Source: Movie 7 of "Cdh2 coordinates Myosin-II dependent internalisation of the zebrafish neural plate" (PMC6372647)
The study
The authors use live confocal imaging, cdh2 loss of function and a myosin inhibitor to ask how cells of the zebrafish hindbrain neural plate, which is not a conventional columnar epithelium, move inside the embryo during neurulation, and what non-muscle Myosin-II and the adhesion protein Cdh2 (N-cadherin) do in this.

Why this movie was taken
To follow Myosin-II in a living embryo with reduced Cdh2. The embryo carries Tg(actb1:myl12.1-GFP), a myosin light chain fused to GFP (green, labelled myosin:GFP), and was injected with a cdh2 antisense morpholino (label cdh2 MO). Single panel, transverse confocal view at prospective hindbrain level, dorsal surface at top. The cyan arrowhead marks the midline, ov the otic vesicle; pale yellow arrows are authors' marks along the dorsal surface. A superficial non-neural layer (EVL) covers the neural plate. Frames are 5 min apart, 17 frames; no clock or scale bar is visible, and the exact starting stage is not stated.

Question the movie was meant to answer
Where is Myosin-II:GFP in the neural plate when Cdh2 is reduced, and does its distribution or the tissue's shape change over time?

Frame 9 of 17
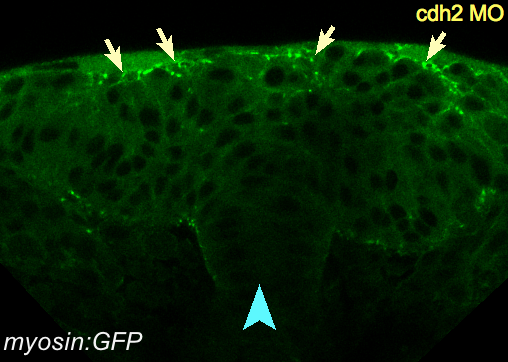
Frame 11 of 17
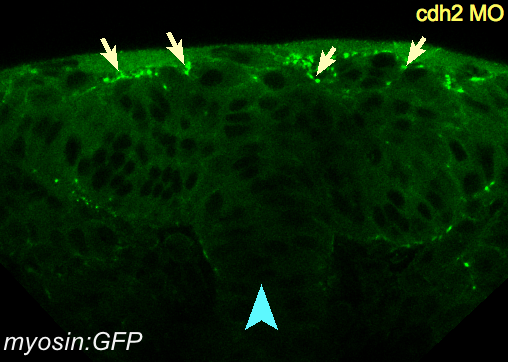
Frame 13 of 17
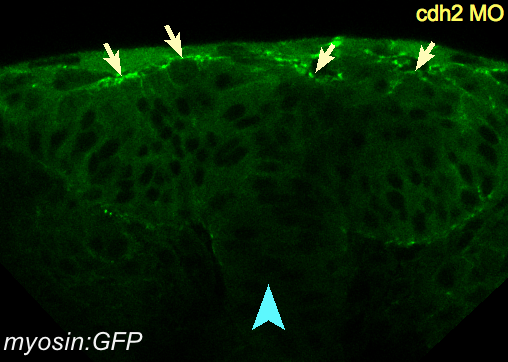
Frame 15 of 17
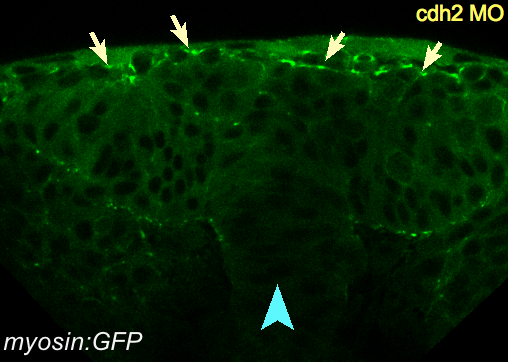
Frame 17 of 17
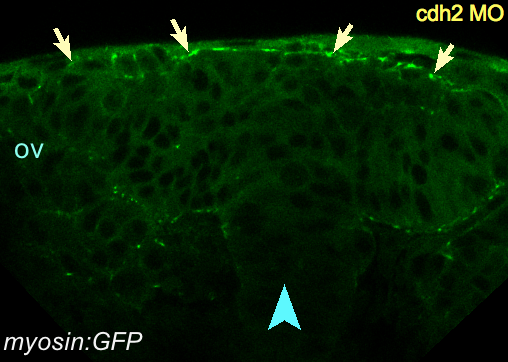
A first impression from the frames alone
Late myosin line may mark a sheet of flat superficial cells above the plate, not a neural contractile cable. Seen: from frame 13, clearest in frames 14-17, flattened or small rounded cells with dark nuclei lie between the EVL and the bright myosin line, so the line there lies beneath a second thin layer. It bridges the midline in frame 17 with no groove. Inference: non-neural ectoderm may be spreading over, or be trapped above, a plate that has not internalised. The midline bridging could then be an interface or closure event separate from neural convergence. Flattened superficial neural cells or EVL nuclei cut obliquely could look the same.

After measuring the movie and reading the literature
Cells lie above a late myosin line
Late in one cdh2-knockdown fish embryo, patches of flat or rounded profiles lie between the outer skin layer and a bright myosin line; nothing in the movie shows whether they are skin cells, brain-plate cells or, at one place, a fluid gap.

What cannot be tested comes first: no marker in this movie separates epidermal, neural, crest and EVL cells, or fluid from a dark nucleus. The question of what the late upper profiles are therefore stays open.

The sighting itself holds in part, in one embryo. In 5 of 5 frames from 13 to 17, flat or rounded profiles lie between the EVL and the deepest bright myosin line, mainly right of the midline. The brightest signal there is deeper than before: 18-24 px against 9-17 px in frames 1-12. A closer look overturned part of my first draft: the midline stretch is not covered by EVL nuclei alone. An oval profile at frame 16 and about three small ones at frame 17 also lie above the line. They remain patches; no continuous sheet is seen, and cells above myosin occur in frames 1-7 too. An automated count gives 3, 2 and 2 such deep profiles in frames 15-17, but wild type reaches 3 as well, so no late rise is shown.

Some dark areas might be spaces. Only 2 of 144 dark objects are both very dark and irregular: 2 of 22 late, 0 of 122 early. One is a crescent around a round body. They lie close together in successive frames and may be one space. Against this, wild type has 1 of 44 by its own 5% cut-off and 6 at a looser one, ordinary nuclei can be as dark, and the profiles are lighter than open interstitial space.

An epidermal sheet is possible but lacks direct support. No edge advances from the side. In the normal forebrain p63 ectoderm closes only by 10 somites, whereas this movie ends near 13.5 hpf with a broad plate. The cdh2 mutant membrane movie shows no continuous second sheet. Wild-type nuclei above myosin show that EVL shape can imitate part of the picture.

I favour, at 45%, rounded or overlapping superficial neural cells above a plate-surface myosin line. Fig 7c shows rounded, myosin-lined neural cells under the EVL in a cdh2 morphant, and the group later reported more gaps between superficial cells in cdh2 mutants. Neural identity and adhesion loss as cause are inferred. What may be new is small: one possible space between plate and EVL off the midline. Imaging myosin:GFP with membrane, p63 and krt18 reporters and a fluid dye in several embryos would decide it.

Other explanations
(a) Non-neural ectoderm over the plate (first reader): 20%, raised from 10% after a check. For: flat nuclear-looking profiles above the line at and right of the midline in frames 14-17. Against: patchy, with no medial edge seen advancing from the side; cells above myosin already in frames 1-7; forebrain p63 ectoderm meets at the midline only by 10 somites in wild type (PMC7846805), while this movie ends near 13.5 hpf with a broad plate; Movie 6 outline places neural tissue directly under the EVL. No marker, so not excluded.
(b) EVL nuclei or obliquely cut EVL: 15%. For: wild-type nuclei above the line; one flat EVL nucleus in most late frames. Against: a second profile beside or beneath the EVL nucleus in frames 15-16.
(c) Migrating crest, dividing or other cells under the EVL: 20%. For: round cells of cell size. Against: none decisive; no marker or tracking.

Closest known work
Nearest: PMC12509490 (opened), same group and tissue: more extracellular gaps between superficial cells in cdh2 mutants at 12 hpf, and EVL-plate space at the wild-type midline. Left as new: at most one possible EVL-plate space off the midline and cells above the myosin line in one cdh2 MO embryo. PMC7846805 (opened): p63 ectoderm closes over the forebrain by 10 somites; different region, wild type. PMC10659374 (opened): vangl2-deficient periderm separates from the plate and rounds up; different gene and cells. PMC6372647 (source, opened). PMC6522512 (publisher correction, listed in a check, not opened).

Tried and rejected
Automatic line tracing often jumped to the EVL edge. Counting profiles above bright signal shows no rise beyond wild type. Absolute darkness does not separate gaps from nuclei. The combined shape and ratio test depends on cut-offs chosen afterwards. Automatic listing of midline profiles in a check mixed in pixels outside the embryo; only the crops and three in-tissue minima (x 242, 294, 307) were used, the third not dark. A moving epidermal edge could not be tracked at 5 min.

